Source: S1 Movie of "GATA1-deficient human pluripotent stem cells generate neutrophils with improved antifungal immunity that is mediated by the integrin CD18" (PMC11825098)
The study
The authors make neutrophils from human induced pluripotent stem cells (iNeutrophils), with or without deletion of the transcription factor GATA1, and test in vitro how they respond to the fungal pathogen Aspergillus fumigatus, compared with primary human neutrophils.

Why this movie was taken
It is a representative time lapse from the co-incubation assays. GATA1-knockout iNeutrophils, unlabelled and seen in grey transmitted light, were added at about 100 per germling to A. fumigatus strain CEA10 germlings (spores pre-grown about 8 h) in a fibrinogen-coated well, in RPMI with 2% human serum. The fungus expresses cytosolic RFP (red); the authors use presence or absence of this signal as their readout of fungal viability. Single panel, 20× objective, 37 °C and 5% CO2. One image every 3 min for 12 h (241 frames; printed clock 0 to 720 min). Scale bar 50 µm.

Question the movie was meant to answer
How do the GATA1-knockout iNeutrophils and the fungus behave when kept together for 12 h, and what happens to the fungus's growth and red signal over that time?

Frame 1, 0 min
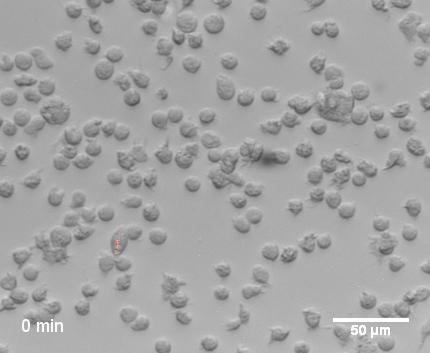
Two opponents share this well: human iPSC-derived neutrophils lacking GATA1, a factor needed for the erythroid, megakaryocyte and eosinophil lineages, and an *Aspergillus fumigatus* germling. In general, neutrophils engulf spores and short germlings, but a hypha that outgrows one cell has to be attacked from outside by many, using NADPH oxidase-derived oxidants, granule proteins and sometimes extracellular traps. Fibrinogen on the glass offers the integrin Mac-1 a ligand, and serum may opsonise the fungal wall. The fungus, for its part, escapes by tip growth. The experiment asks whether these cells can find the germling, contain it and kill it; cytosolic RFP should persist while the fungus stays intact and fade if it dies.

At the start the neutrophils are scattered rather than massed on a target. Many are round, about 11-12 µm across and probably just settled, while others already have ruffles, spikes or trailing tails, signs of adhesion and active actin. A few much larger cells suggest a mixed culture. The single RFP-positive germling is alive by the authors' criterion. Only its brightest stretch, about 10 µm, is obvious; fainter RFP continues toward one end, so the germling is probably nearer 15-20 µm long. It lies within the outline of one elongated cell, with others touching, so it may already be engulfed, although a cell lying over it would look the same.

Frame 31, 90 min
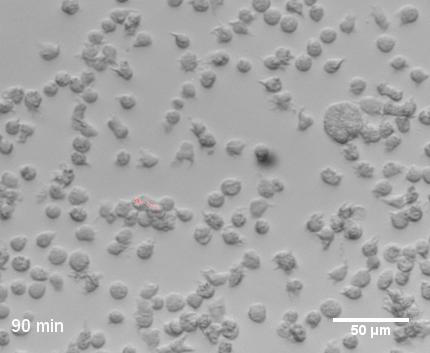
The neutrophils are handling the germling physically, and in the last 15 minutes they gather around it. The fungus elongates very little: once its RFP is clearly visible, within the first few minutes, it already spans roughly 17 µm, and it is still only about 17-20 µm at 75-90 min. Its apparent lengthening at the very start is mostly faint RFP becoming visible. Tip extension is therefore slow from the outset, although tilting or bending would also shorten the visible length.

The germling also swings through a wide angle and ends about 30 µm from where it began. A fungus cannot crawl, so the attached cells are probably dragging it, which strengthens the case for engulfment or a firm grip. Only a few cells hold it until 75 min; by 90 min a cluster of roughly ten surrounds it. In primary neutrophils, LTB4 relay can drive such swarming (PMC9038224), but chance encounters by motile cells could also contribute.

RFP persists, so the fungus remains viable by the authors' criterion. Its patchiness at 90 min may be early damage or overlying cells. Away from the fungus, neutrophils keep relocating, many with tails or ruffles.

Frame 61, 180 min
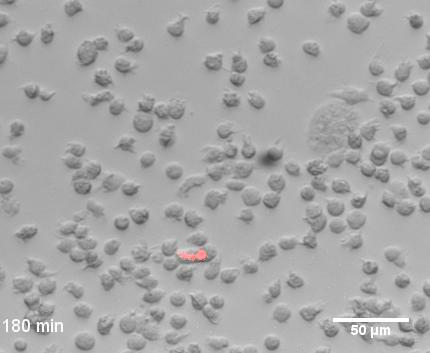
The swarm proves transient: the neutrophils pack tightly around the germling at 105 and again at 120 min, but by 135 min most of the mass lies to one side, and by 165 min it has broken up. In mouse neutrophils, receptor desensitisation through GRK2 limits swarms (PMC9038224); here the attractant may simply have faded. Similar clumps form and dissolve elsewhere, including on the very large flat cell, so clustering is not specific to the fungus.

One elongated cell appears to keep the germling. From 135 min a cell outline closely follows the fungus, favouring engulfment by one or two cells, and the germling is carried to almost 50 µm from its 90 min position.

RFP roughly doubles or triples over the interval and becomes more continuous, so the earlier patchiness was probably overlying cells or focus, not damage. The fungus is probably still making protein, although a better-focused position would also brighten it. It is only about 17-22 µm long with no escaping hypha: viable by the authors' criterion, but strongly restrained. Containment does not require the swarm to persist, at least so far.

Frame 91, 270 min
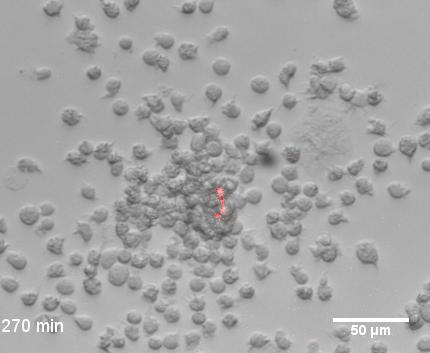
The neutrophils launch a second, much larger swarm, so the earlier dispersal was a pause. By 195 min a small clump grips one side of the germling, by 210-225 min dozens of cells pack around it, and by 270 min the aggregate spans roughly 80 µm while the surrounding field thins. Growth this fast suggests self-amplifying recruitment, perhaps LTB4 relay or signals from dying neutrophils. The mass extends well to one side of the fungus, so cells are probably also responding to one another.

The germling is carried about 30 µm in the first half hour, then shifts less but turns inside the cluster; its brief shortening at 231-240 min is probably tilting. It reaches about 22-24 µm, so it still lengthens, but by only a few micrometres.

The fungus keeps gaining RFP as the swarm builds: its signal is brightest around 240-255 min, several-fold above the first hour, so it was probably still metabolically active while surrounded, although a shift in focus could add to this. The trend then reverses. By 270 min RFP has fallen to about half its peak and looks thinner and more broken, which could be the first sign of damage, or cells covering the fungus.

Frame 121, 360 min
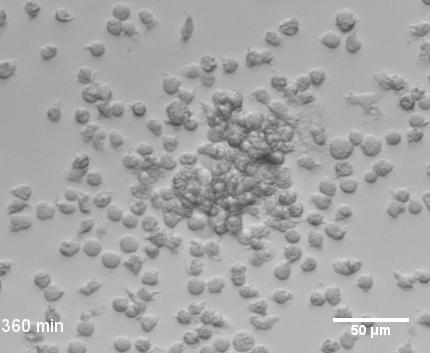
The fungus loses its RFP, so by the authors' criterion it is killed in this interval, inside the swarm. The collapse begins at once: RFP drops about fourfold between 273 and 276 min along the germling's whole length, partly returns at 282 min, then fades through 285-288 min to a bare trace at 291-294 min, with no germling visible from about 303 min. The brief return means that covering cells or focus account for part of the dip, but the decline as a whole is not reversed. Loss within half an hour suggests that the wall and membrane were breached, letting cytosolic RFP leak out or be degraded, probably by oxidants and granule proteins; the frames cannot say which. In primary human neutrophils facing the same fungal strain, disappearance of cytosolic RFP was likewise scored as death (PMC10174577). Piled-up cells could hide a weak signal, but no hypha emerges in the next hour, which favours death.

The neutrophils do not disperse once RFP is gone. The swarm splits into lobes at 315 min, packs together again, then spreads toward the large flat cell, with two lobes by 360 min. Residual fungal wall, signals from dying neutrophils or ongoing relay between cells could sustain it.

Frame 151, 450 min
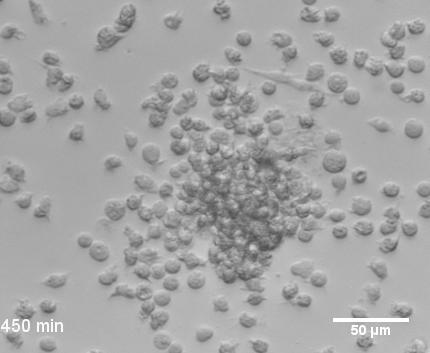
The neutrophils keep swarming for well over two hours after the fungus lost its RFP, so recruitment no longer depends on a growing target. The two lobes at 360 min merge by 390 min and pack into a dense, piled-up mass about 70 µm across by 405 min. It loosens and tightens again, then spans roughly 85-90 µm at 450 min, with its bulk shifted away from the flat cell's frayed edge. Cells inside remain mobile enough to remodel the aggregate.

A second cluster, about 40 µm wide, assembles near the flat cell within 6 minutes, by 366 min. It loosens by 387 min, re-forms by 405 min, lies beside the main swarm at 435 min and is gone as a distinct group by 450 min, having merged or dispersed. Such competing centres fit cell-to-cell signalling, perhaps LTB4, though residual fungal wall could still attract the main swarm.

No germling-shaped RFP or escaping hypha appears; only a very weak, diffuse RFP-channel haze flickers in the pile around 423-438 min, more like autofluorescence of packed cells. This fits killing, although the thickened pile could hide weak signal.

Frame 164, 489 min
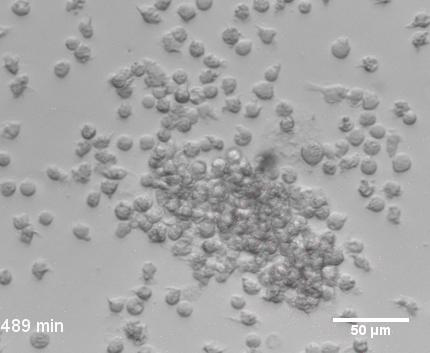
The swarm stays active but changes from a compact heap into a long, travelling aggregate, so the neutrophils are still motile and still attracted to one another about three hours after the fungus lost its clear RFP signal. At 456 min they pack into a mass about 85 µm across. By 468 min they stretch away from the flat cell, and at 477 min an arm of cells trails back on one side. By 489 min the aggregate is roughly 140 µm long, looser and flatter at the trailing end, with a dense lobe at the far end. A local attractant source, perhaps LTB4 from clustered or dying cells, has probably shifted into that lobe; cells carrying fungal remnants could also draw the others along.

Faint RFP-channel specks flicker in the pile from about 459 min and are strongest at 489 min, yet vanish at 486 min. They are scattered over tens of micrometres of packed cells rather than gathered into a germling-sized rod. That pattern favours autofluorescence or background, or RFP already dispersed among the cells, over an intact fungus, although a hidden survivor cannot be excluded.

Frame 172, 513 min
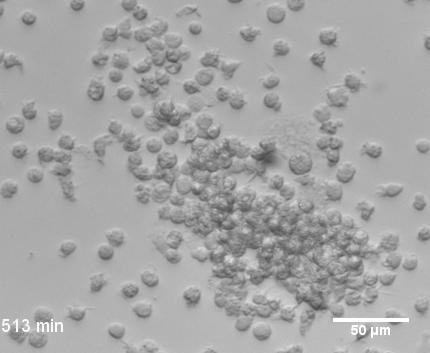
The neutrophils stay swarmed but share the aggregate out more evenly, as if the attractant no longer comes from one dominant point. The dense far lobe stays compact until about 504 min, then loosens and broadens, while cells pack into a tongue back toward the flat cell by 510 min. At 513 min the swarm is still roughly 140-150 µm long, with more single cells and gaps along its lower and far edges. Small clumps also form in the trail of neutrophils behind it, and a group just outside the swarm appears to join its edge. These fit several weak, short-lived signalling centres, probably relay between cells, rather than pursuit of a single target.

The RFP-channel specks persist to 498 min but are absent from 501 min on. Such abrupt loss, with no hypha seen, favours background or autofluorescence over a surviving fungus, partly restoring the case for killing; the pile could still hide weak signal.

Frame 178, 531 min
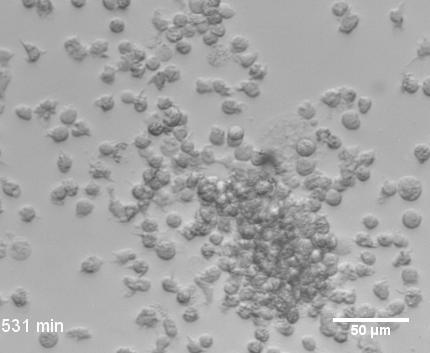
The neutrophils pull the stretched swarm back into one dominant centre, so the even sharing I described at 513 min was a passing phase. The trailing arm first bunches into its own lobe beside the flat cell by 519 min. The aggregate then loosens, and at 525 min gaps separate a dense core from many loose cells. Within the next 3-6 minutes the neutrophils repack, and by 531 min they form a pile about 100 by 65 µm reaching the flat cell's frayed edge. Such quick loosening and regathering fits bursts of a short-lived relay signal, probably LTB4, better than a fixed target.

Outside it, about ten cells form a separate clump in the trail. Near this clump a pale, granular, ghost-like cell persists from 522 min; it may be dying and releasing danger signals, though a thinly spread living cell is possible.

No RFP or hypha appears, even when the swarm opens, which modestly strengthens the case for killing; the dense core could still hide remnants.

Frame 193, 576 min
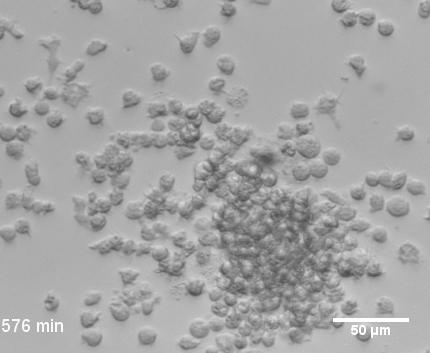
The neutrophils keep the swarm as one dominant centre, and recruitment now seems to balance loss: for 45 minutes the pile changes shape but stays largely in place. Its core packs tightly around 540 min, draws out toward the flat cell by 552 min, then recompacts at 561 min with a small knob of cells left beside that cell. By 576 min the dense core is roughly 70 by 95 µm, with looser cells around it.

Satellite clumps in the trail repeatedly form and dissolve, while the field beyond thins. By 576 min several neutrophils line up in short files leading toward the pile. In *Dictyostelium*, head-to-tail chains form by relay of cAMP, and neutrophils relay LTB4 in a comparable way (PMC8262914); such relay is possible here, though chance contact could also align cells. Pale, granular cells recur at the margins; if dying, they could add danger signals.

No RFP-positive hypha emerges from the swarm, consistent with killing.

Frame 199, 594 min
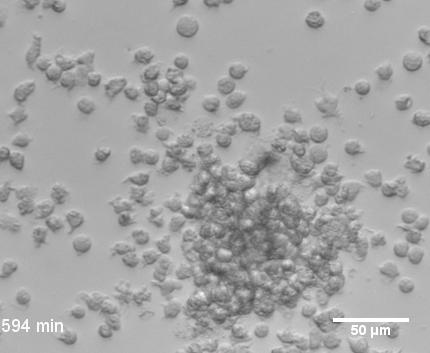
The neutrophils hold the swarm in place for another 18 minutes, still a steady state in which cells arrive, leave and rearrange while the whole persists. The pile stays beside the flat cell: it packs densely at 582-585 min, draws out in part toward that cell at 588 min, and by 594 min has a core roughly 85 by 100 µm. One flank is looser, with flatter, ruffled cells that are probably spreading on the glass rather than climbing the pile.

In the trail, the upper file I described as leading to the pile instead thickens into a satellite clump by 579-582 min. Its cells open into a ring at 588 min, pack into a group about 40 µm wide at 591 min, then loosen within 3 minutes. Such brief centres fit local relay signalling, probably LTB4, that the main swarm outcompetes, though adhesion after chance contact is possible.

No RFP or hypha appears in the swarm or around it, consistent with killing.

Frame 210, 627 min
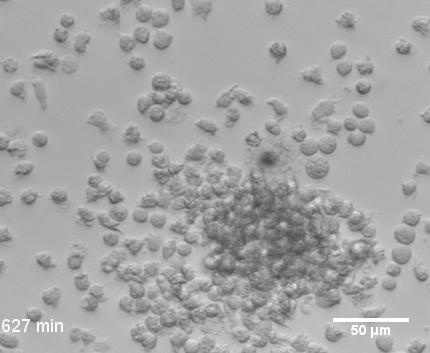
The neutrophils keep the same swarm centre beside the flat cell, but its edge loosens as they redistribute between a piled core and a thin apron. The swarm slackens at 600-606 min, when a cleft partly separates a flank of cells from the core, then regathers into one dense pile about 100 µm across by 612 min. By 627 min the core is roughly 90 by 70 µm, while a broad band of flatter, mostly single-layer cells spreads along the side away from the flat cell. These may be arrivals waiting at the margin or cells leaving the pile; single cells cannot be tracked well enough to tell.

The satellite clump packs and opens again, ending as a knot about 35 µm wide, so weak local centres persist, probably through relay signalling. A large, round, granular cell stays still beside the swarm from 600 min, so not every cell responds; it may be immature or dying.

No RFP or hypha appears, consistent with killing.

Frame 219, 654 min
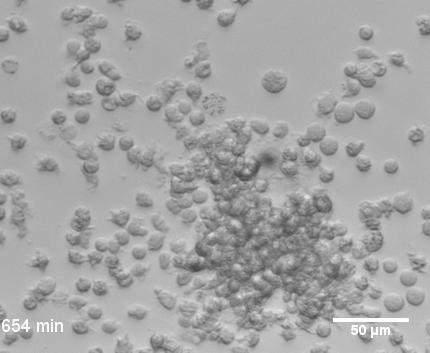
The neutrophils stop packing toward a single centre and stretch the swarm past the flat cell, so the attractant source has probably split or shifted again. The pile draws in and deepens until about 636 min while the apron seen at 627 min thins, which suggests that some of those cells joined it, although others may have left. From 642-645 min cells build up along one flank of the flat cell, and by 654 min they form an arm about 45 µm long, ending in a compact knob, attached to a looser core roughly 95 by 90 µm.

The satellite knot draws into a file at 642 min, briefly regathers, then disperses by 654 min, as expected of a short-lived local relay.

The large round cell I called still seems to have been displaced about 60 µm, mostly after 648 min; without a visible front, it was probably pushed or drifted. Pale granular cells persist at the margin, possibly dying.

No RFP or hypha appears, consistent with killing.

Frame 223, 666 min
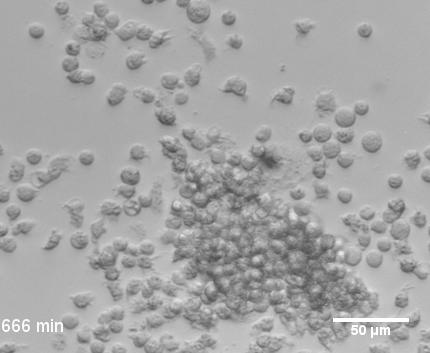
The neutrophils gather the stretched swarm back into one continuous mass, so the split I inferred at 654 min was another brief phase. The arm beside the flat cell is still a distinct dense knob at 657 min, then broadens into the main body by 660 min. The mass loosens in its lower part at 663 min and repacks within 3 minutes into a wedge about 150 µm long and 80-90 µm wide. Its densest cells lie toward the end away from the flat cell, whose thin granular sheet is now more exposed. Such fast fusion of centres fits short-lived relay signals, probably LTB4, reinforced by cell-cell adhesion.

The large round cell and the speckled, probably dying cell are both displaced away from the swarm; the speckled one travels roughly 80 µm by 663 min without a visible leading edge. Their shared direction suggests passive drift of poorly attached cells, not chemotaxis.

No RFP or hypha appears, consistent with killing, though the pile remains opaque.

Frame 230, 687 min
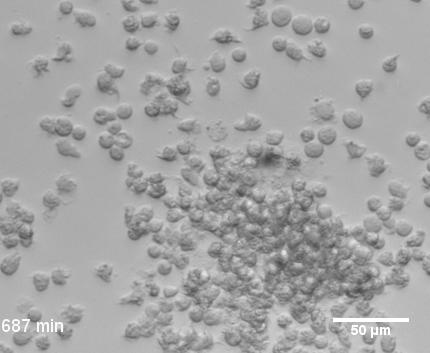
The neutrophils keep the swarm as one mass and cycle it through loosening and packing again, so local attraction outlasts the RFP signal by more than six hours. At 669 min a gap partly separates the cells near the flat cell from the main body. By 678-681 min they form a dense, piled band reaching back toward the flat cell, still compact at 684 min. Within the next 3 minutes the flank away from the core opens into small groups with bare glass between them, leaving a dense core roughly 80 by 70 µm. Release this quick suggests that attraction, probably relayed LTB4, dips while cells stay motile and only weakly adherent to each other.

Small clumps form outside the swarm, including a knot about 35 µm wide beyond the loosened flank. A pale, granular ghost near the flat cell is probably a dead cell. The large round cell and the speckled cell that were drifting away have left the field, while another large round cell shifts about 20 µm in the same direction by 687 min, so displacement of loosely attached cells continues.

No RFP or hypha appears, even where the swarm opens, consistent with killing.

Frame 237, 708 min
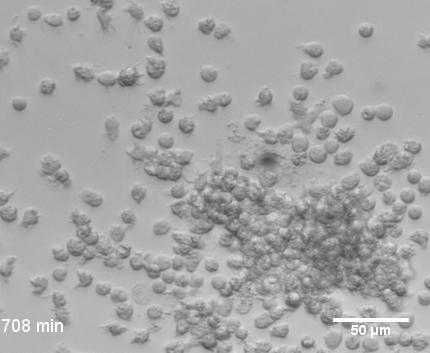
The neutrophils regather after the loosening at 687 min, then begin dividing the swarm between two centres, so local attraction is still active nearly seven hours after the fungus lost its RFP. By 693-696 min they form a broad, piled mass; by 702 min cells build up at the end beside the flat cell, and at 705 min a notch between two lobes exposes that cell's granular sheet. At 708 min a compact lobe about 45 µm wide remains joined to the larger, deeper pile, the whole spanning roughly 150 µm.

Outside, neutrophils line up in a file about 100 µm long pointing toward the swarm, while two clumps, each about 40-45 µm wide, stand near its edge. Several competing sources of relayed signal, probably LTB4, would explain this, though contact adhesion could also hold files and clumps together. The ghost-like remnant near the flat cell suggests that some cell death accompanies the swarming.

No RFP or hypha appears, consistent with killing, although the piles remain opaque.

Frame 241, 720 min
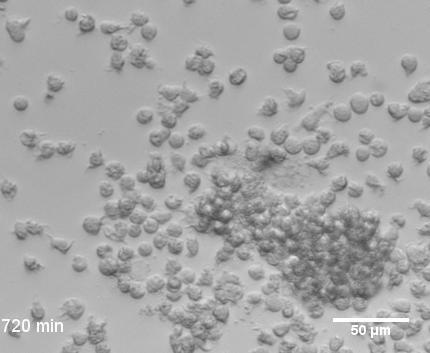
The neutrophils end the 12 hours still swarming, with the division into two centres now clearer. The larger pile packs tightly at 714 min, loosens slightly by 717 min and is compact again at 720 min, about 70 µm across. A bridge of cells joins it to a smaller lobe, about 35-40 µm wide, beside the flat cell. Neutrophils that fringed the main pile at 708 min have joined it or moved away, exposing glass along its flank. Two nearby foci of relayed signal, probably LTB4, plus cell-cell adhesion would explain this.

Outside, the long file breaks into a loose field of cells, so that alignment did not become a sustained stream; one clump thins while another persists near the swarm.

No RFP or hypha appears. Over the whole movie, the neutrophils held the germling to about 17-24 µm; its RFP rose until about 250 min, collapsed from about 270 min and was gone by about 303 min, and no outgrowth followed. This supports killing by the authors' criterion, although the opaque pile could hide remnants. Swarming long outlasted the fungal signal, so these GATA1-knockout cells remained motile and responsive, without clear resolution.

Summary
GATA1-knockout iNeutrophils act as motile hunters that hold a fungus and recruit one another. In primary neutrophils, recruitment is amplified by LTB4 relay (PMC9038224); here the signal is inferred, although the study's companion movie S2 shows GATA1-knockout cells migrating toward LTB4.

At 0 min one cell overlay or enclosed the RFP-positive germling, which spanned roughly 17 µm once its faint signal was clear. It lengthened only to about 22–24 µm by 210–270 min, while attached cells apparently dragged it. A first swarm formed around 90–120 min and broke up by 165 min, although one or two cells seemed to keep the germling. A second, larger swarm grew from about 195 min. RFP rose several-fold to a peak near 240–255 min, halved by 270 min, dropped sharply at 276 min, partly returned at 282 min, and was gone by about 303 min.

The swarm then persisted until 720 min, repeatedly packing, loosening, splitting and merging near a large flat cell. Oxidants and granule proteins are plausible killing agents, but the movie identifies neither.

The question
The movie answers the behavioural question clearly, and the killing question partly. The neutrophils contacted the germling early, clustered transiently (90–120 min), then swarmed durably (about 195–720 min). The fungus grew only a few micrometres, brightened while held, and lost RFP between about 255 and 303 min. No hypha emerged by 720 min, supporting killing by the authors' criterion.

Opaque piles could hide weak signal. Faint RFP-channel specks at about 423–438 and 456–498 min are scattered through the pile and come and go, so autofluorescence or background is likelier than a survivor. This one germling has no fungus-alone, GATA1-intact or primary-neutrophil comparison here, so the movie cannot show how the knockout changes the response, or how often killing occurs. In another study primary human neutrophils killed one wild-type CEA10 germling while a second escaped in the same movie (PMC10174577), so one outcome cannot stand for all.

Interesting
1. *Restraint precedes RFP loss.* Growth was slow from the start, about four hours before RFP collapsed, and RFP rose meanwhile, so the fungus was probably contained but metabolically active: containment and killing may be separate steps. Confidence is moderate, because tilt, focus and brightness affect apparent length and signal. Test with confocal imaging, a membrane-integrity dye, a fungus-alone control and NADPH oxidase inhibition.

2. *The swarm outlasts its target.* Swarming continued for nearly seven hours with shifting centres, perhaps from self-sustaining relay, weak stop signalling or residual fungal wall. Primary human neutrophils also form fluctuating, unresolved swarms on mid-sized *Candida* clusters (PMC7184738), so this need not be a knockout effect. Persistence is certain; the cause is not. Block LTB4 synthesis or its receptor BLT1 after RFP loss, examine GRK2, and compare with primary neutrophils and killed fungus.

3. *Ghost-like cells accompany swarming.* Pale, granular cells are clear from 522 min, notably at 531 and 654 min, and may be dying and feeding the swarm with danger signals. Confidence is low, since thin spreading could look similar and they may be incidental. Neutrophils in swarms on *Candida* release extracellular traps from about 8 h (PMC7184738), a possibility these frames cannot test. Use SYTOX, annexin V and citrullinated-histone staining, asking whether death precedes new clusters.

